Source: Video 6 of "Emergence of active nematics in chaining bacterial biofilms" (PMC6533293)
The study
The authors film biofilms developing from single bacteria, mostly on agar, and combine this with computer simulations to ask how mechanical forces shape the growing structure.

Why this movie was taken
It is the liquid counterpart of the agar experiments, removing the friction between cells and an agar surface. Wild-type B. subtilis suppresses biofilm formation in liquid LB broth, so strain BAK50 is used: it carries sinI, a gene that promotes the chaining state (cells staying attached after division), under an IPTG-inducible promoter, and was supplemented with 100 µM IPTG. Cells express sfGFP from a Pveg promoter, so bacteria appear white on black. A droplet of the suspension sits between two glass slides 100 µm apart at 21 °C. Single-panel fluorescence time-lapse on a stereomicroscope; frames 15 min apart; the printed clock runs from 00:30:00 to 17:15:00 (read as h:min:s). No scale bar is visible in the frames supplied. The faint vertical stripe at left is not explained in the paper.

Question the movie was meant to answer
How do the length and shape of the growing bacteria change over time in liquid, without an agar surface?

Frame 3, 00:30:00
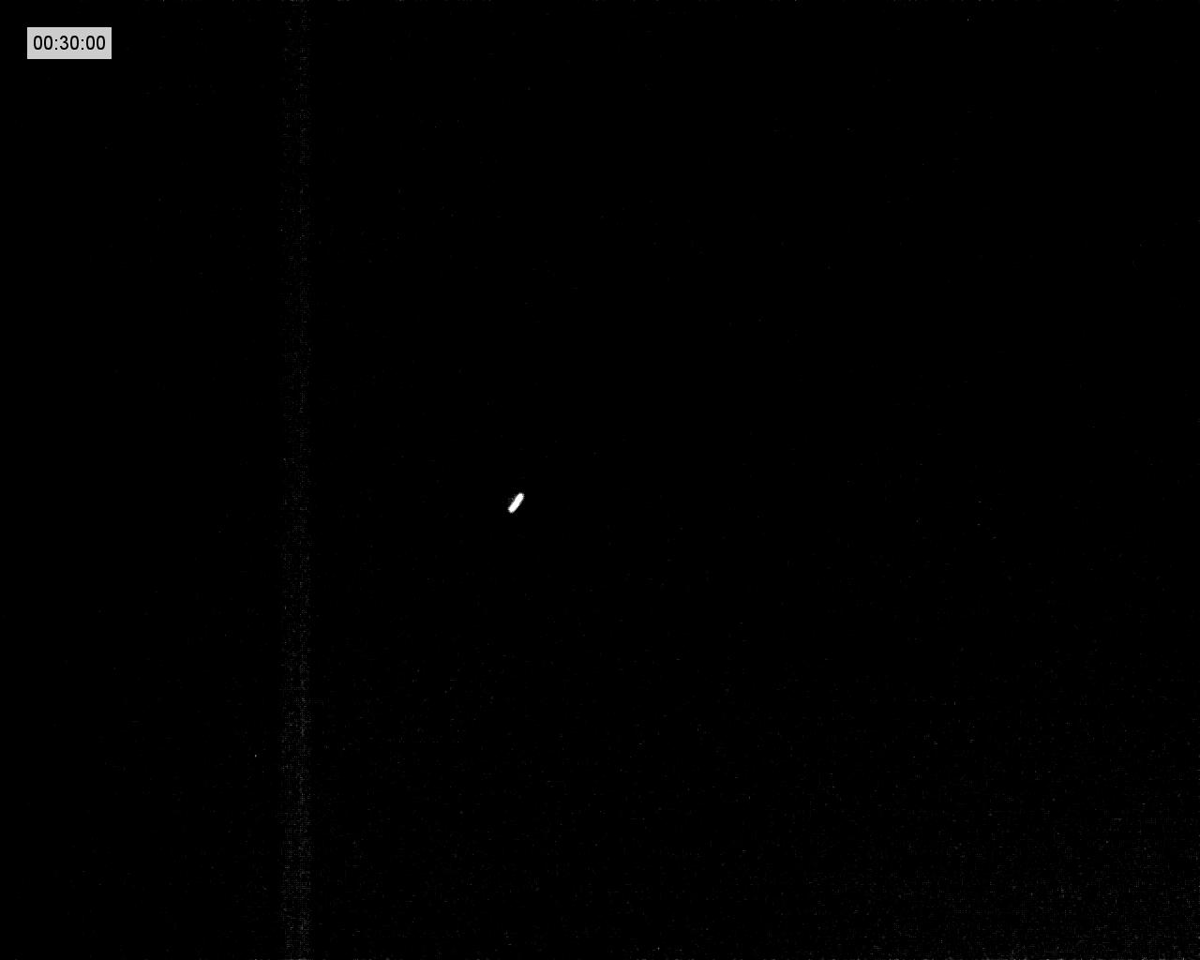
The filmed system is a short founder filament of Bacillus subtilis, and the experiment asks what shape it takes as it lengthens with only fluid around it. Rod cells of this species insert new peptidoglycan along their side walls, so each cell elongates along its axis and then divides by a septum. In other work, SinI binds and inactivates the repressor SinR, which releases the matrix genes; with SlrR, it also shuts down flagellin and the autolysins that split daughter cells apart. IPTG-driven sinI should therefore hold daughters end to end in a non-motile chain. Because every cell in a chain adds length, the whole should grow roughly exponentially, with its ends pushed outward ever faster. Fluid drag on a long chain could then compress its middle until it buckles, even without agar friction; the movie can test that.

At 30 minutes, the field holds one bright, straight, stubby rod with no bend and no neighbours. It is strongly expressing sfGFP from Pveg, consistent with a living cell, but this cytoplasmic label does not resolve septa here, so it may be one cell or a few still joined. At this length, drag is probably far too weak to bend the stiff wall.

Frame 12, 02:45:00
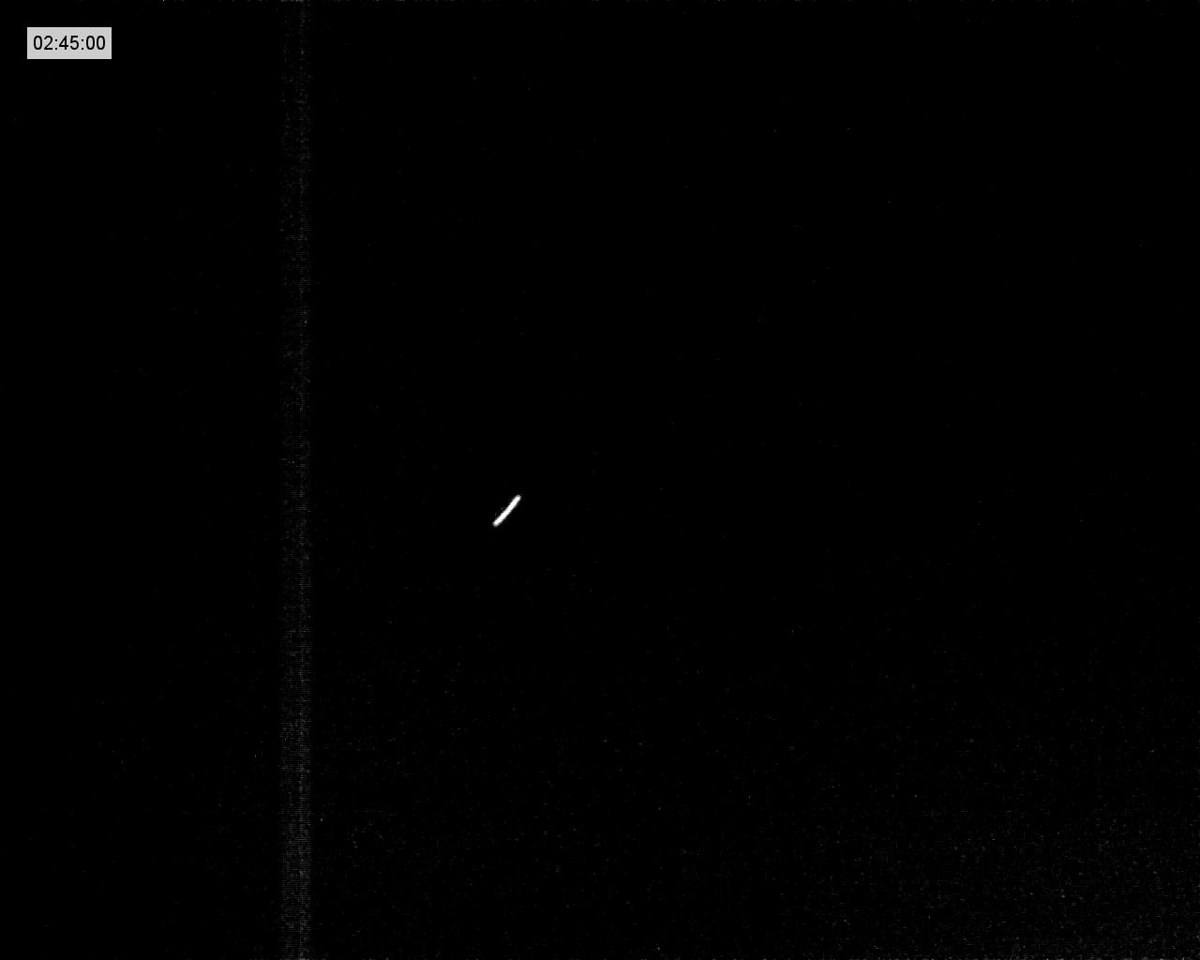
The founder filament is elongating steadily along its own axis, reaching somewhat under twice its starting length in 2 h 15 min with no obvious pause. That implies a doubling time of roughly two to three hours, plausible for B. subtilis at 21 °C, well below its optimum. Wall insertion along the side walls of the cells is probably driving this. The outline also narrows by nearly a fifth, which is more likely a weaker sfGFP glow per unit length, or a change in focus, than thinning of the wall. Because that glow pads the very short founder most, true growth may be nearer twofold.

No piece breaks away and the filament does not swim off; it only shifts and turns slightly. This fits daughters staying joined in a non-motile chain, although divisions remain unresolved. The filament is still nearly straight, with at most a faint curve too small to call buckling, so its bending stiffness probably still far exceeds the viscous compression from this slow growth.

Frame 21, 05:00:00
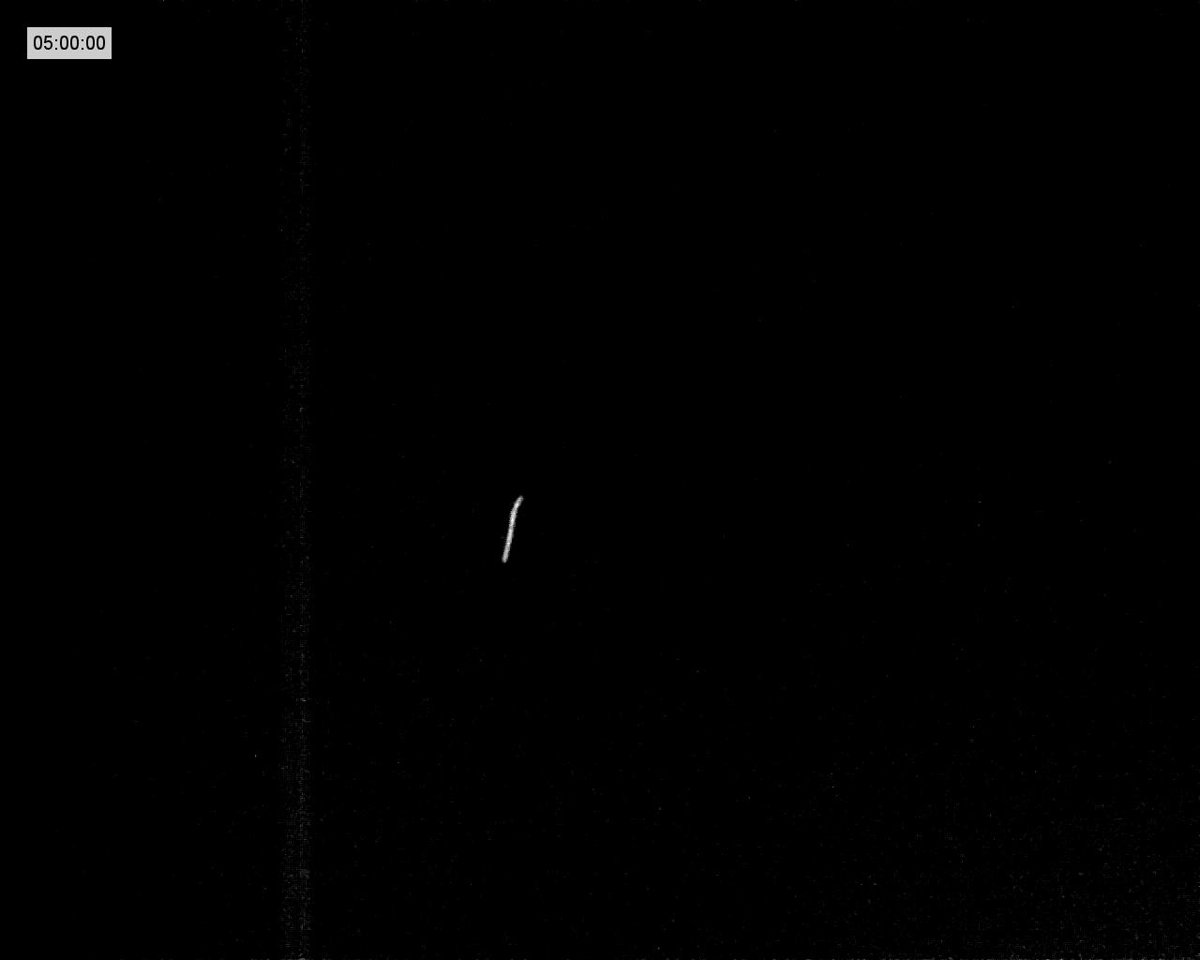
The filament is still lengthening at close to its earlier proportional rate, gaining roughly 1.7- to 1.8-fold in this 2 h 15 min. The absolute gain is therefore larger than in the previous interval, as expected if cells all along the chain insert wall and the length grows exponentially. It stays in one piece, consistent with sinI-driven chaining, though septa are not resolved.

Growth is lopsided in space: one end barely moves while the other advances, and the filament swings around the nearly stationary end, mostly in two steps of about 10° at 03:30 and 04:45. A free chain should push both ends outward, so that end may be stuck to glass, although drift could cancel its advance.

The filament remains straight until 04:30, then shows a clear bend near the stationary end by 04:45, together with the second swing. Drag-driven buckling of a free chain should start nearer the middle, so this is more likely local, perhaps a held tip resisting the swing or a flexible cell junction. The chain's sfGFP signal per unit length falls by about 30% while its total still rises by about a fifth, so growth is probably diluting protein made earlier; bleaching or defocus could contribute.

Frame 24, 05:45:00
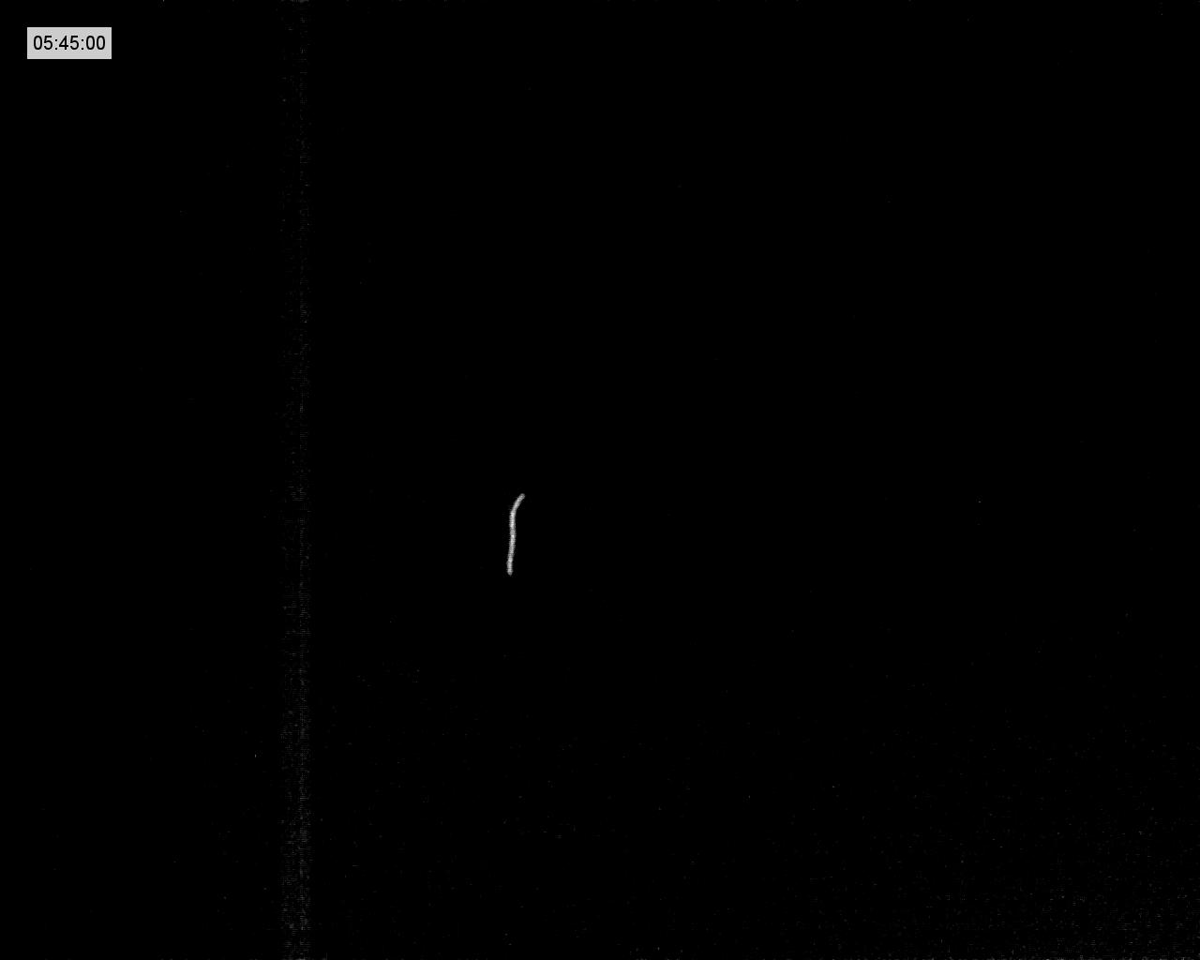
The chain keeps growing at an unchanged proportional rate, adding roughly a fifth to a quarter of its length in 45 minutes, a doubling time near two and a half hours. The segments on both sides of the bend lengthen, which fits cells all along the chain inserting side wall, and nothing detaches.

The bend, present since 04:45, sharpens gradually from about 20° at 05:00 to nearly 30°. The short segment holds its direction while the long arm swings, and a gentler second curve begins in that arm, so the chain is becoming slightly S-shaped. Because the short tip now creeps outward while the bend hardly moves, any attachment may lie near the bend rather than at the tip, as I suggested earlier; drift could still mimic this. Growing on both sides of a held region would turn and bend the chain. Slow sharpening also fits wall growth fixing the curve, or early buckling, but the off-centre position still argues against simple drag on a free, uniform chain.

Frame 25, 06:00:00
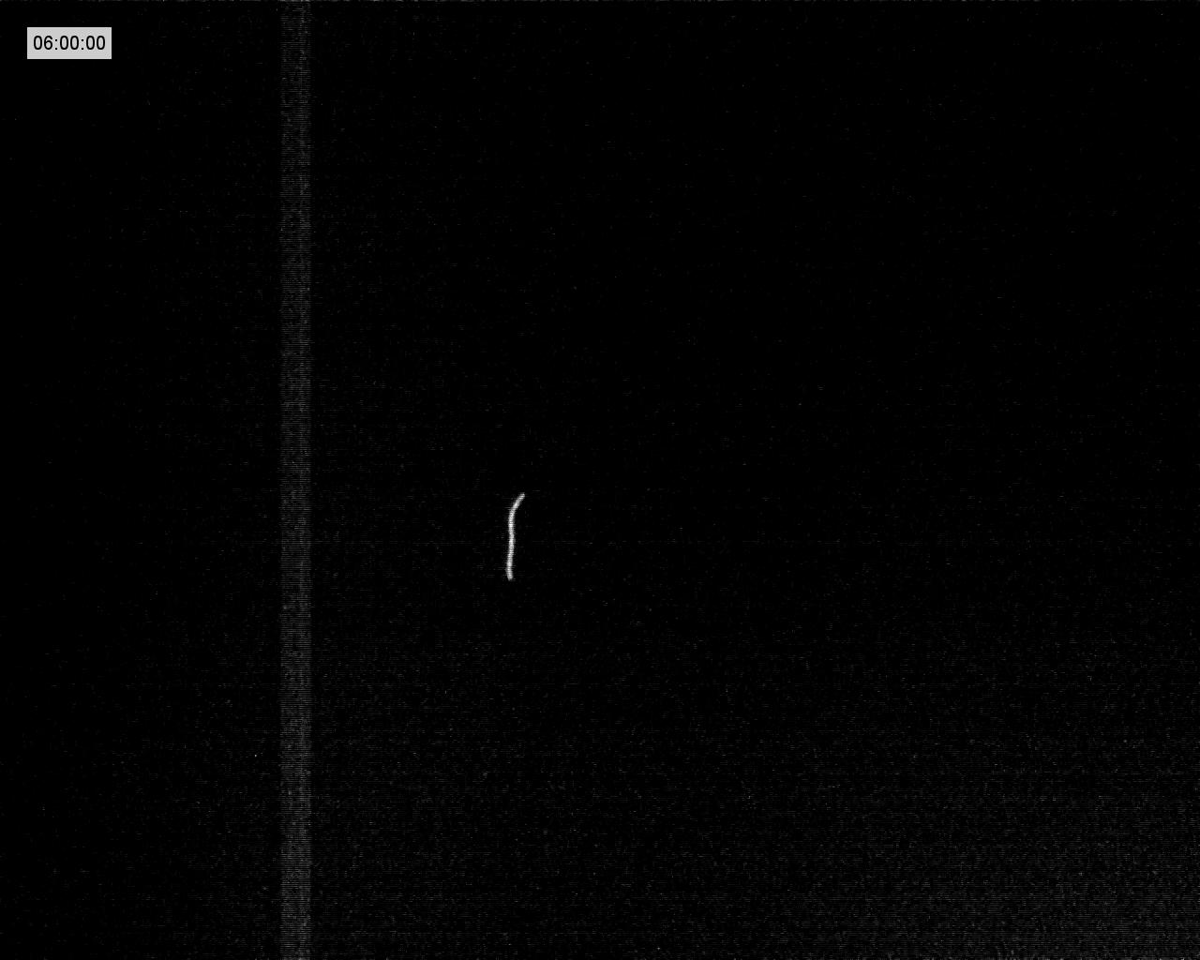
The chain simply keeps elongating, adding roughly 7 to 9% of its length in 15 minutes. That matches the doubling time of about two and a half hours seen before, so neither nutrients nor the growing curvature has measurably slowed wall synthesis. Most of the advance is at the tip of the long arm, while the short tip barely creeps outward. This is expected if every cell elongates at a similar rate and the bend region stays nearly still, because the longer arm contains more growing wall.

The main bend holds at close to 30°, with no change beyond measurement error. The long arm keeps its shallow reverse curve, and its far tip may be starting to turn slightly. Several gentle curves in one unbranched chain would fit early compressive buckling better than a single weak junction, but they are still too slight to decide. The chain remains in one piece, and the brighter background makes its sfGFP intensity unreliable here.

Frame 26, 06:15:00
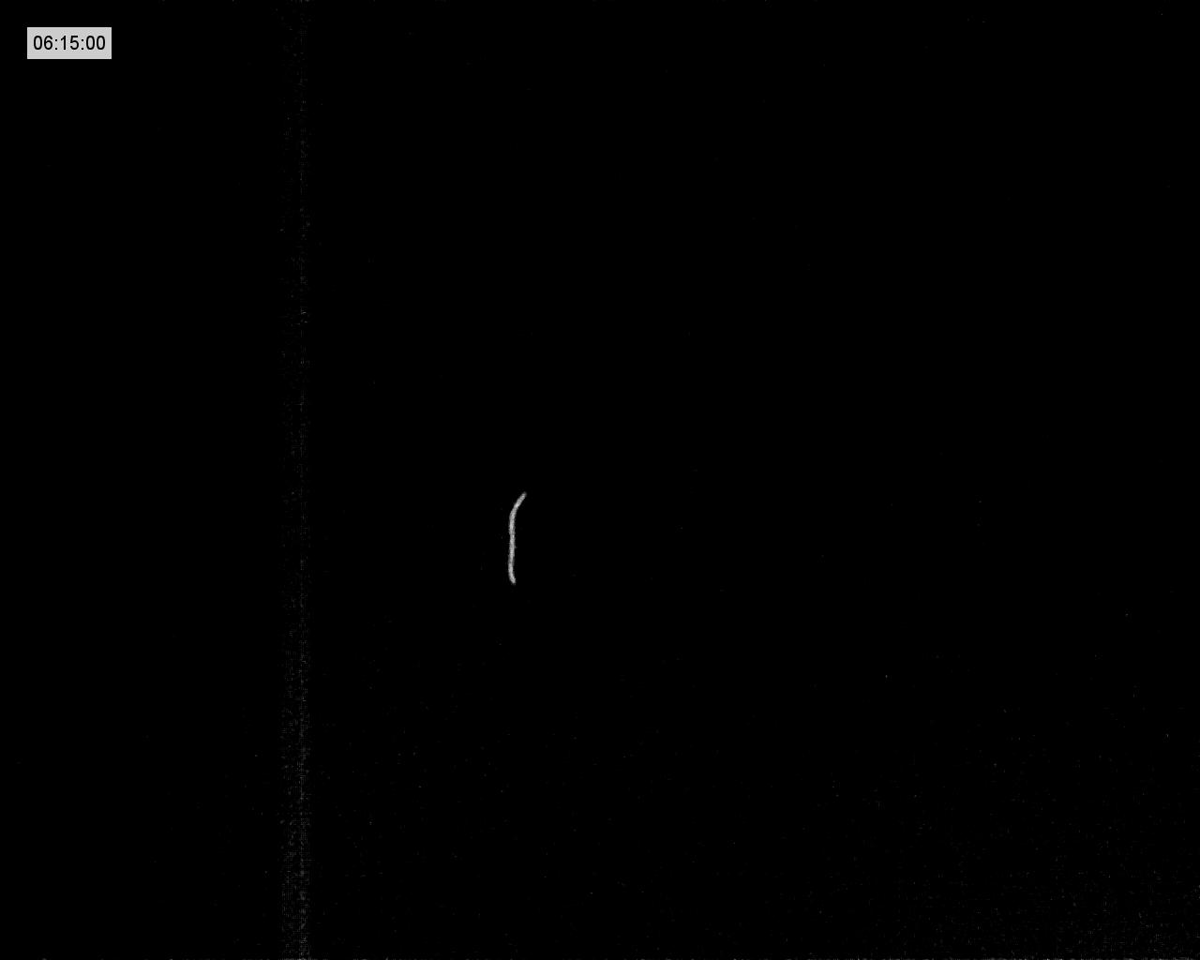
The chain is still elongating and now curves at a second place: the last part of the long arm has turned by roughly 15 to 20° relative to the rest of that arm. Length rises by about 5 to 7% in 15 minutes, close to the earlier rate, so side-wall synthesis continues and the daughters remain joined.

The far tip turns toward the same side as the short tip, so the chain now looks more like a shallow bracket than the S shape I described earlier. The first bend is essentially unchanged. Compression from fluid drag falls to zero at a free end, so this near-tip curve is difficult to explain by simple buckling. It may instead reflect contact with glass, a bend at a cell junction, or uneven wall growth. B. subtilis cells are also known to twist as they elongate (PMC8561393), so an already curved tip may have rotated into view. The sfGFP signal per unit length continues its slow decline, which fits growth diluting protein made earlier; the drop in background since 06:00 is a separate imaging change.

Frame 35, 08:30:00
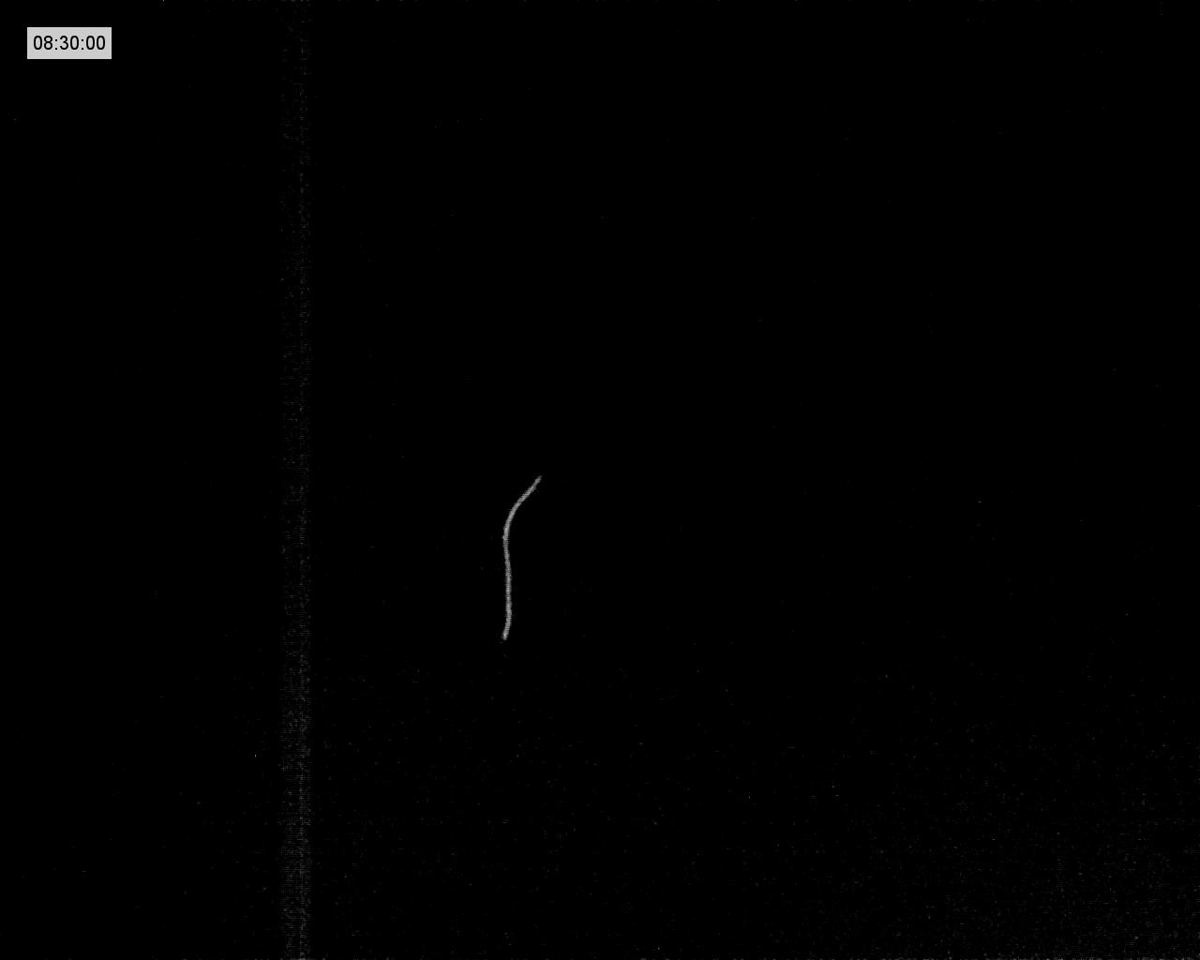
The chain almost doubles again in 2 h 15 min, growing about 1.9-fold, so side-wall synthesis continues at a doubling time near two and a half hours. Daughters stay joined in one unbranched filament. Both tips now advance clearly, the long arm's more, while the main bend shifts little. This fits growth all along the chain and argues against a fixed short tip.

The far tip's curve turns further toward the short tip's side by 07:00, disappears by 07:30, then reappears facing the opposite side from 07:45 onward, making the chain a shallow S. A fixed in-plane bend from uneven wall growth cannot explain this reversal alone. The tip is probably a curved segment rotating about the chain axis as growth adds twist; flow or glass contact could also swing it.

The main bend never reverses and opens a longer arc, reaching about 40°, so the chain is not turning as a rigid whole. Its middle stays nearly straight, without clear drag-driven buckling.

